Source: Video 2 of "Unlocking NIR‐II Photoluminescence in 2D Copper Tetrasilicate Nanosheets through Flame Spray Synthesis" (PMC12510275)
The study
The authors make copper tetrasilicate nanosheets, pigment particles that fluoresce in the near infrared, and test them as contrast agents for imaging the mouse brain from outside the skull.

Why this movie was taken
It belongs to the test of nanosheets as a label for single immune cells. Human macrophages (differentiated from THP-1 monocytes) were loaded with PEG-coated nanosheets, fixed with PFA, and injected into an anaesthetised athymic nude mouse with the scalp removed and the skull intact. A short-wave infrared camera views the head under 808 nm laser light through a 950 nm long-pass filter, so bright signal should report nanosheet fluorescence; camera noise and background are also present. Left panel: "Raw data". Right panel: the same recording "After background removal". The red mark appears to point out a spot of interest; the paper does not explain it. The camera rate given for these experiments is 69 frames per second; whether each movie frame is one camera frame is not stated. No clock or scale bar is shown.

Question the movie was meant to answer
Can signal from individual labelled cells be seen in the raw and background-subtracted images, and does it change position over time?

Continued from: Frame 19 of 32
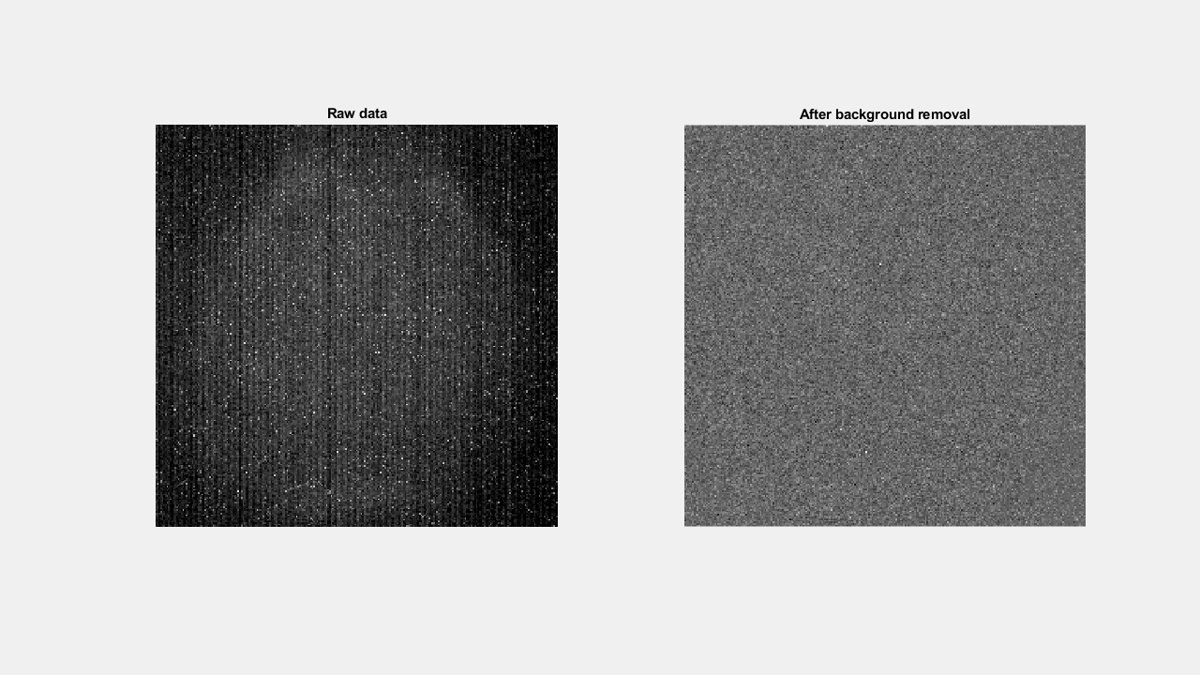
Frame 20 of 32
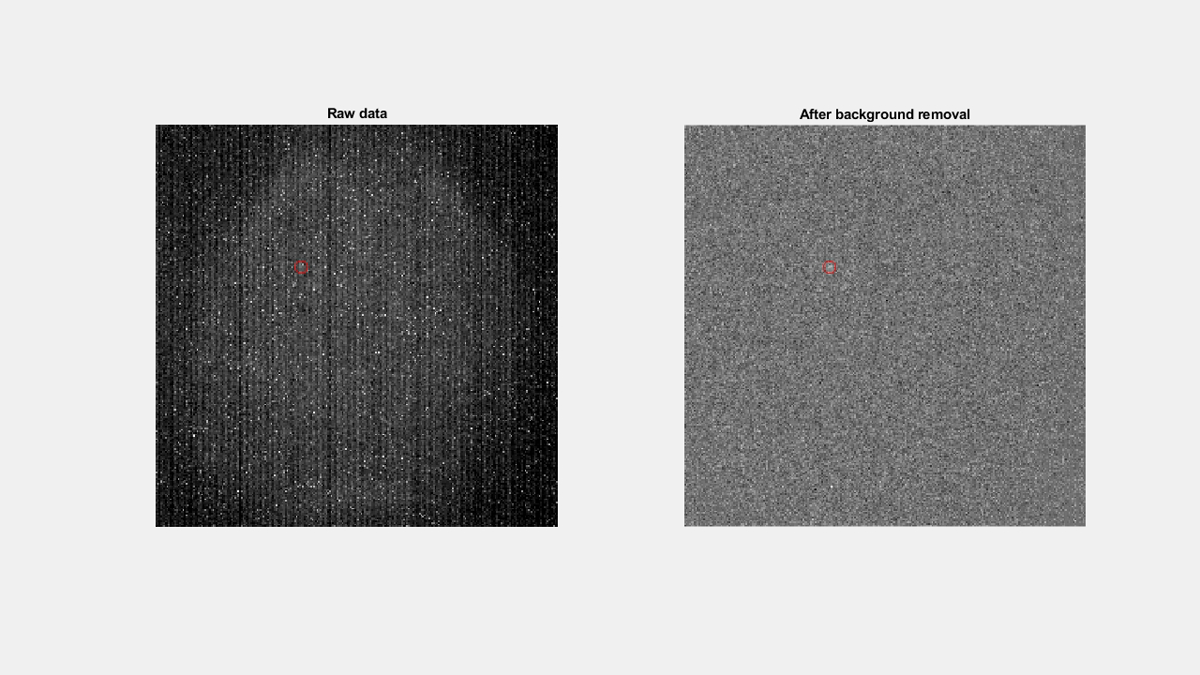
The second labelled macrophage comes back into clearer view and is still being carried inward by blood. The mark returns around a nanosheet signal that is the strongest cell-sized patch on the head, about 2.5% of the head glow's width beyond the faint position of one frame ago and almost exactly along the same line. Measured from the bright patch two frames earlier, the cell has averaged about 1.6% of the glow's width per frame, matching its previous pace. Continuity of place, heading and speed makes one cell that briefly dimmed much more likely than a new arrival.

That brief dimming during steady progress suits uneven bone, a small change of depth or noise, and does not suit a cell that stopped. On the assumed scale and frame rate the speed is near 11 mm/s, far too fast for a capillary.

The sharp speck noted last time is no longer at its position, so it was probably a flickering pixel. The head glow stays put.

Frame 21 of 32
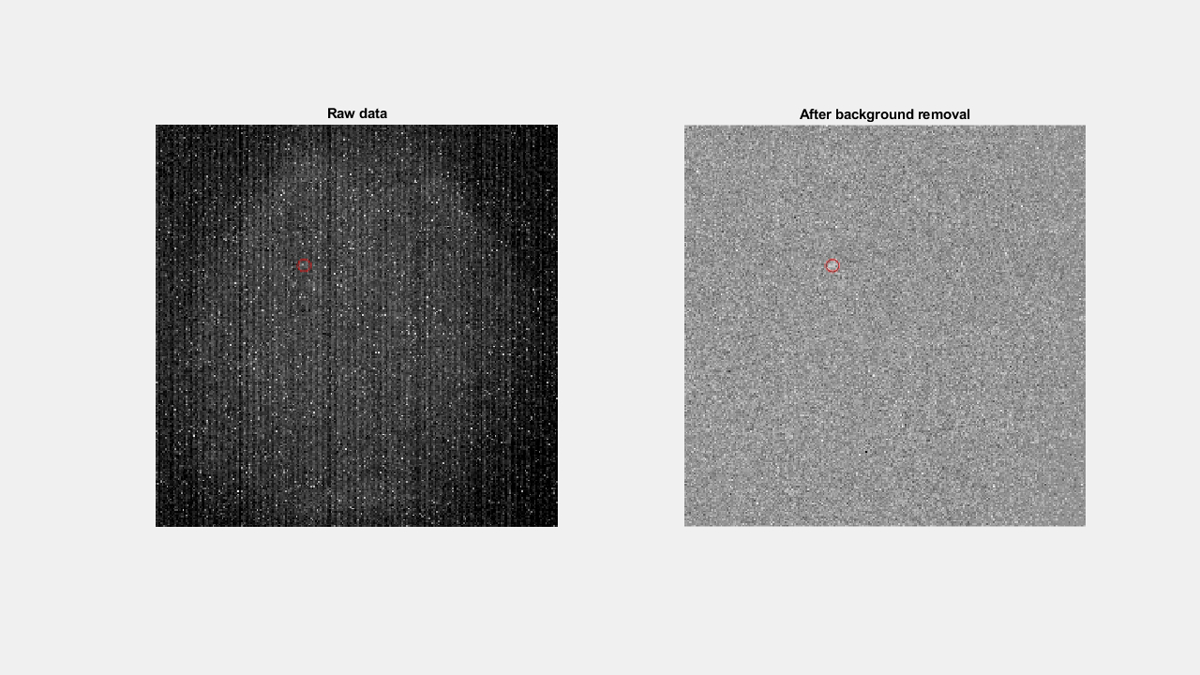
The second macrophage continues inward with the blood, though this step is short. Its nanosheet signal stays the strongest cell-sized patch on the head and moves about 1% of the head glow's width toward the apparent midline, with a slight lengthwise part toward the glow's narrower end, while the glow itself stays put.

Taken alone, the step means roughly 5 to 8 mm/s on the assumed scale and frame rate, slower than the first candidate. However, the patch is wider than the step, and its apparent centre can be wrong by one or two pixels, so this small move after a large one need not be a real change of pace. Over the last five frames the average is near 1.3% of the glow's width per frame, about 9 mm/s. A heartbeat could also produce uneven steps, but the strength of the signal does not allow the two to be separated.

The sustained inward heading separates this cell from the outward-moving first one and suits a vein draining toward the sagittal sinus or an artery running up to the midline.

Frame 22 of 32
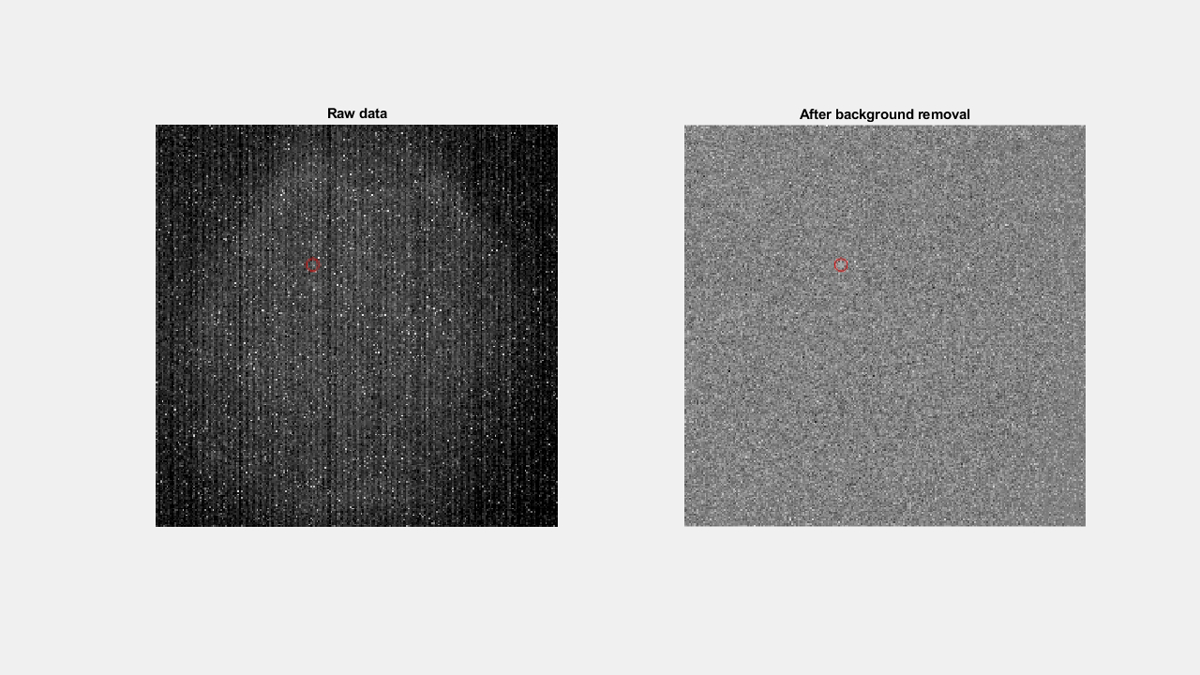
The second macrophage is still being carried inward by blood. Its nanosheet signal moves about 2.5 to 3% of the head glow's width closer to the apparent midline, with almost no lengthwise drift, while the glow stays put. The repeated heading weakens the idea that the cell was held at a wall or branch.

This step alone would mean near 18 mm/s on the assumed scale and frame rate, more than twice the previous one. Short and long steps have alternated since the patch became clear, which is what locating errors of a pixel or two would produce; pulsing flow over a heartbeat of several frames should instead give smoother runs of slow and fast steps. The average over the last six steps, about 1.5% of the glow's width or 10 mm/s, is the safer figure.

A speed of that order rules out a capillary in all but a badly wrong scale, but it does not separate artery from vein. Inward drainage to the sagittal sinus therefore remains plausible from direction only.

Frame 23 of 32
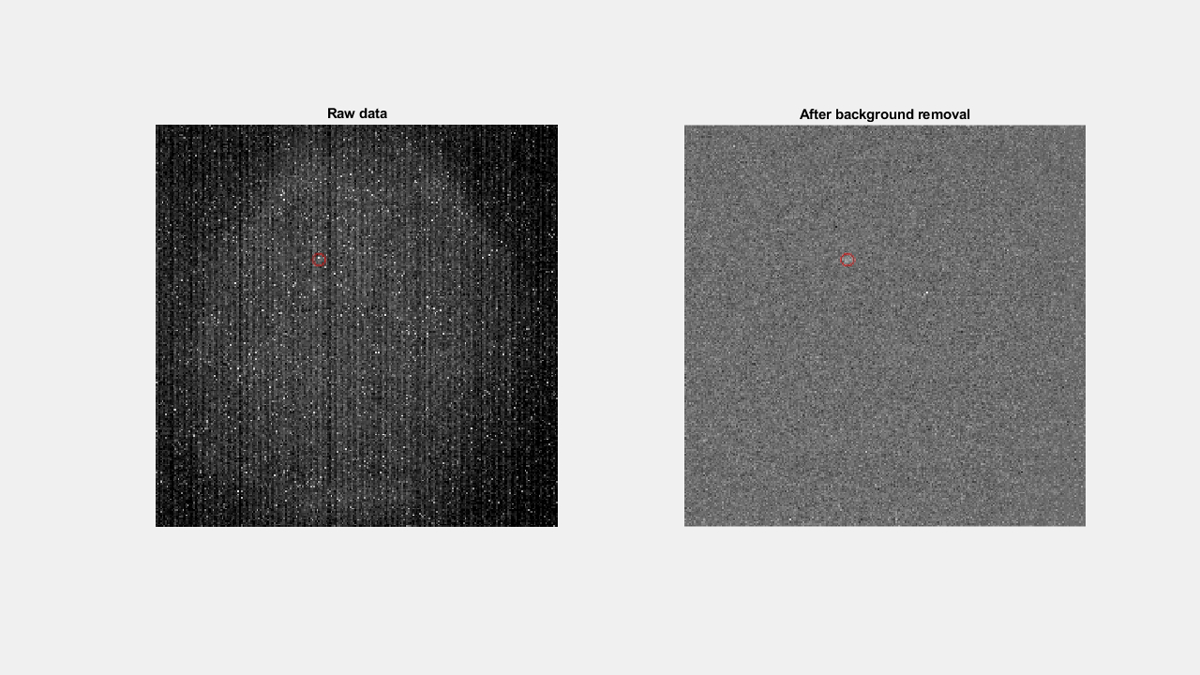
The second macrophage is probably following a bend in its vessel. Its nanosheet signal moves about 2% of the head glow's width toward the apparent midline and nearly as far lengthwise, toward the glow's narrower end, while the glow stays put. After a run of almost purely inward steps this oblique move would suit a curving vessel or a branch, though one or two pixels of error in the previous faint position could create part of it.

The patch is now among the brightest so far and several pixels wide, unlike a lone sharp speck elsewhere, which strengthens the case for a scattering-blurred cell; the cell may be shallower or under thinner bone, or noise may be lower here.

The full step, about 2.5%, gives near 18 mm/s on the assumed scale and frame rate, while the average since the patch became clear is about 11 mm/s. Cortical arterioles usually carry blood faster than venules (PMC9191662), but with both scale and frame rate guessed, speed cannot choose between them. A vein turning as it approaches the sagittal sinus would fit the path.

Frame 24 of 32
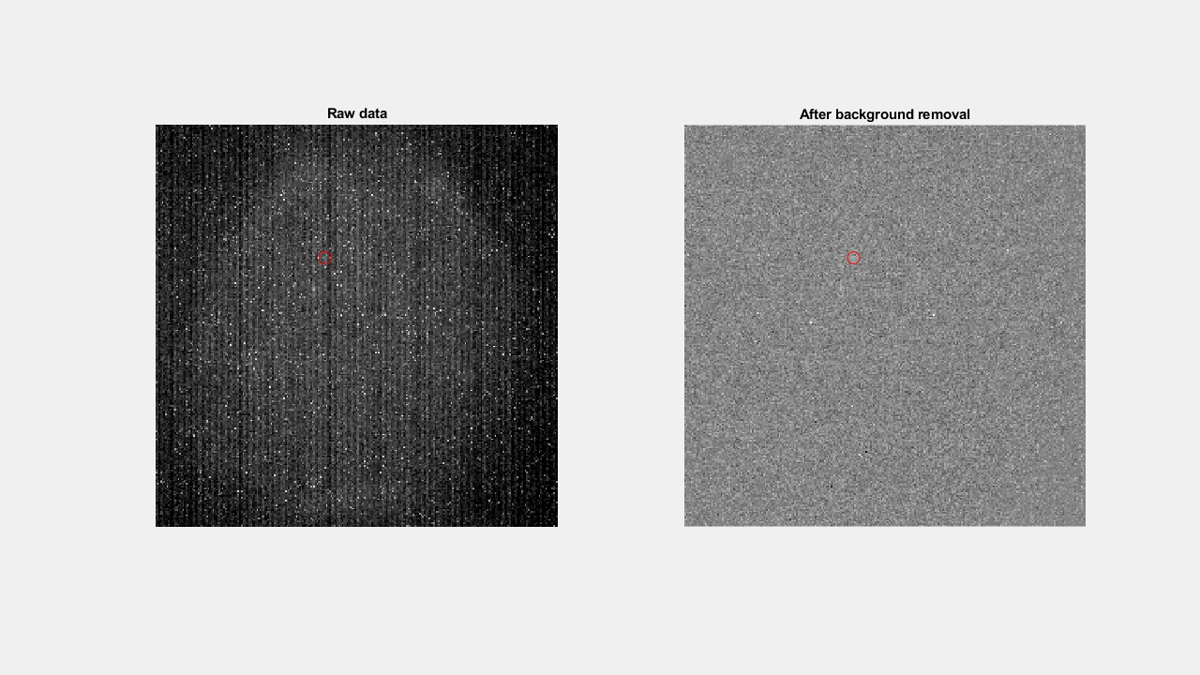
The second macrophage is probably still being carried by blood toward the apparent midline, though this frame supports it less firmly. The mark moves about 2% of the head glow's width, mainly inward with a smaller lengthwise part toward the glow's narrower end, while the glow stays put. The nanosheet signal inside it has faded from the last frame's bright patch to about the strength of the best noise elsewhere. The cell may have moved deeper or under more strongly scattering bone, or noise may be hiding it; an earlier dimming of this cell was followed by recovery farther along the same course.

Taken over the last two steps, the heading is clearly more oblique than during the inward run, so a gentle bend remains likely, although the weak centre here cannot give its exact angle.

On the assumed scale and frame rate, this step is near 15 mm/s. The difference from the last step is within positional error and does not show a heartbeat. It still favours a fast vessel over a capillary, without separating artery from vein.

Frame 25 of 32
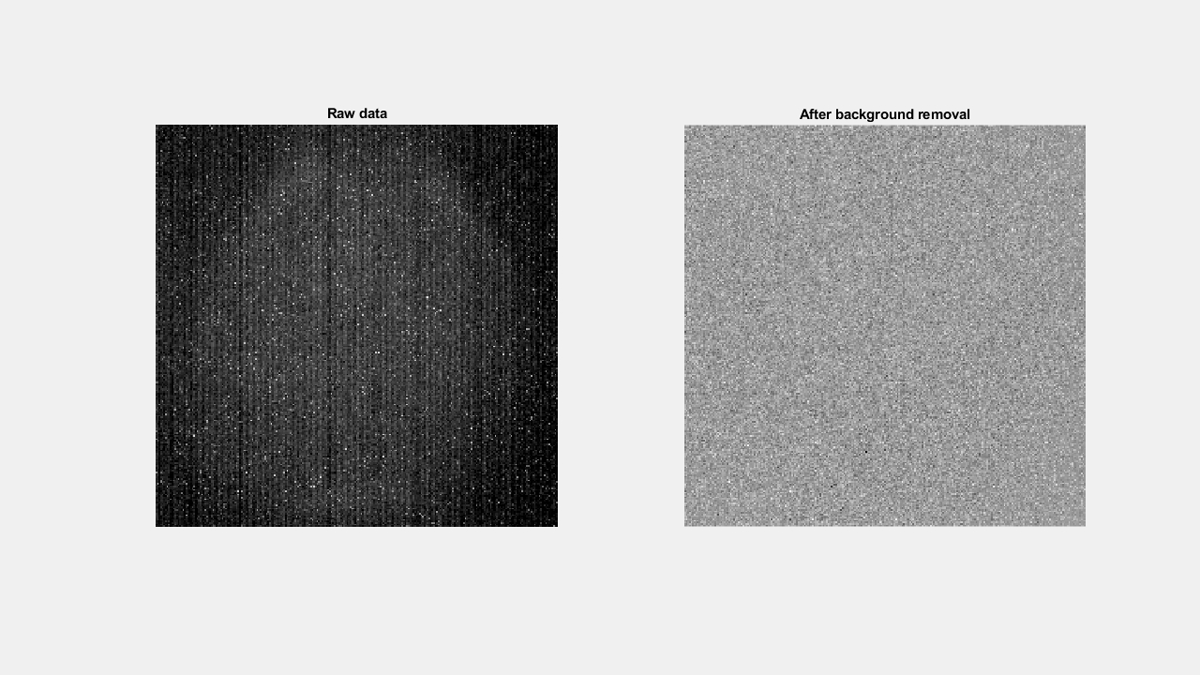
The second macrophage fades further but probably remains on course in the blood. The mark is gone, yet the strongest cell-sized patch on the head, weak as it is, lies about 3% of the head glow's width farther inward and toward the glow's narrower end, close to where the recent steps would place the cell. By strength alone it could be noise; by place it fits one more step along the bend.

No signal persists at the last marked position, so lodging gains no support. Two dim frames in a row would suit a slightly deeper stretch of vessel or a patch of more strongly scattering bone, but a weak signal fluctuating against noise would look the same.

The cell is still short of the apparent midline, so its entry into the sagittal sinus has not been seen. If these are consecutive camera frames, it has been clear for about 130 ms, roughly one typical heartbeat, which is too short to test for pulsatile flow with steps this uncertain. The head glow stays put.

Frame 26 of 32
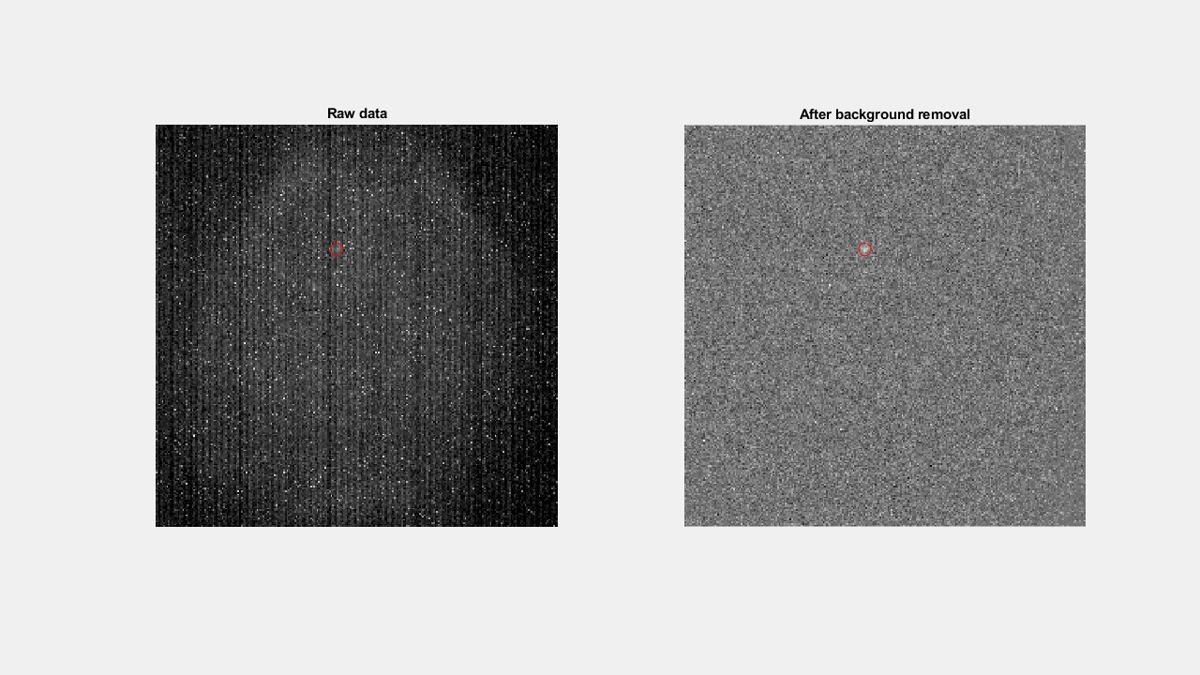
The second macrophage shines out again as blood carries it toward the apparent midline. Its nanosheet signal is compact, several pixels wide and the brightest of the recording so far. It lies two ordinary steps beyond its last marked position, on the same oblique course, with the weak patch of one frame ago in between. One cell that dimmed for two frames explains this far better than a separate cell appearing just where the first was expected.

The recovery in brightness suits a return to a shallower stretch of vessel or more transparent bone. The nanosheets themselves should not change this fast, so brightness here probably reports depth and bone, with some noise, and not how much label the cell carries.

The cell is now about 5 to 8% of the head glow's width from the midline and still closing on it at an oblique angle. The sagittal sinus, or a vein about to join it, is therefore a strong candidate, though no vessel is visible; a turn to run lengthwise along the midline would favour the sinus. The head glow stays put.

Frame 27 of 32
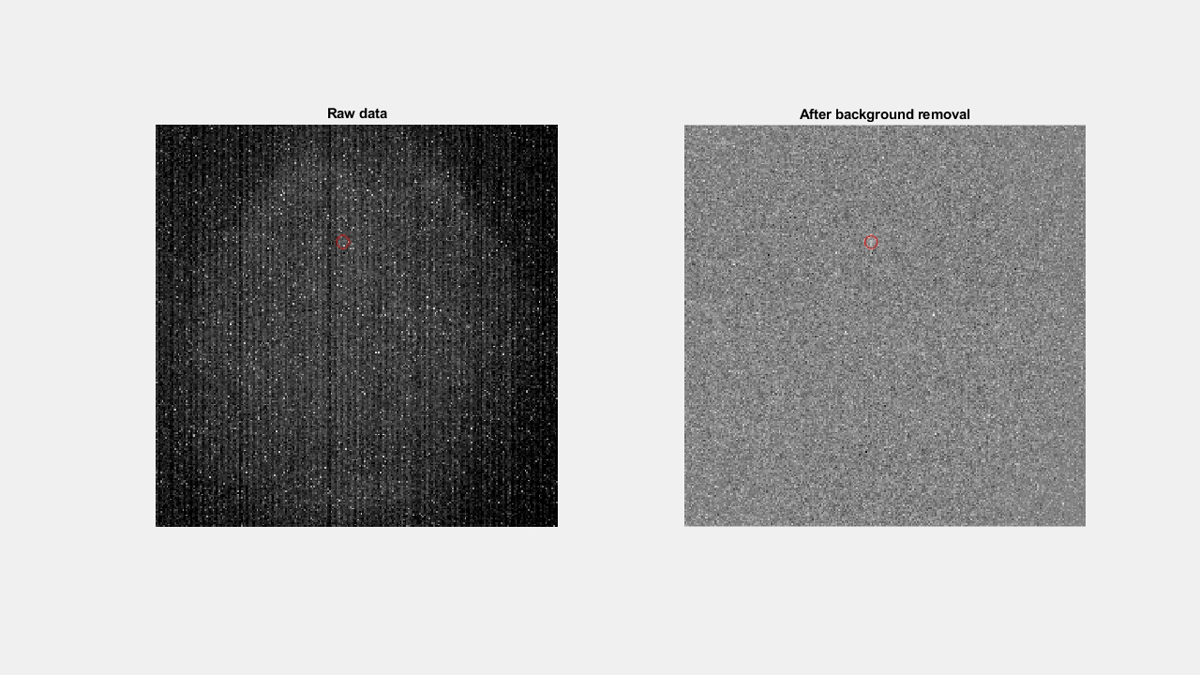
The second macrophage keeps being carried obliquely by blood and is curving more lengthwise. Its marked nanosheet signal shifts about 3% of the head glow's width, as much toward the glow's narrower end as toward the midline, while the glow stays put. The bright patch has left its earlier position, which argues against a lodged cell.

The heading has turned progressively, from almost straight inward to diagonal, and a smooth turn is what a cell held in one curving vessel should show. In this study's other recording, where contrast fills the vessels of the head, side veins curve in this way as they join the midline sinus, so a tributary approaching the sagittal sinus fits well. An artery curving across the region is not excluded.

The step is near 20 mm/s on the assumed scale and frame rate. Recent steps have been longer on average than when the cell first became clear, so it may be speeding up, as expected where veins converge. The signal is weaker than one frame ago but still the strongest cell-sized patch on the head.

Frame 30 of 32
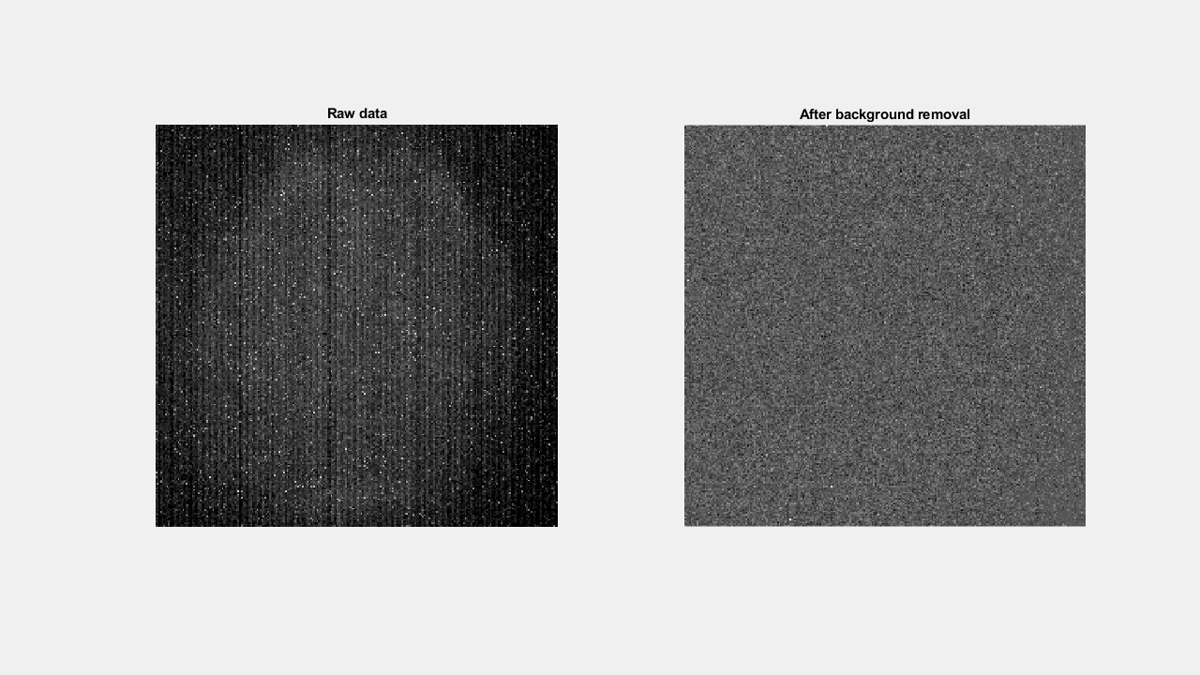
The second macrophage is carried on toward the midline and turns to run mostly lengthwise. Its marked signal steps about 2% of the head glow's width twice, toward the glow's narrower end and ever less sideways. In the last frame the mark is gone, but the strongest cell-sized patch on the head lies about 3% farther on the same curve, so the cell is probably still moving there and has not lodged. On the assumed scale and frame rate it averages near 16 mm/s.

An arc that comes in from the side and straightens along the midline is the path expected of a cell passing from a surface vein into the sagittal sinus. If the narrower end is the snout, forward flow does not argue against this: in rodents the sagittal sinus also drains forward, into the rostral rhinal veins (PMC10944460). If that end is the back of the head, backward flow along the sinus would fit as well. The vessel itself is not visible, so an artery remains possible.

The glow stays put, so the motion is the cell's and not the animal's.

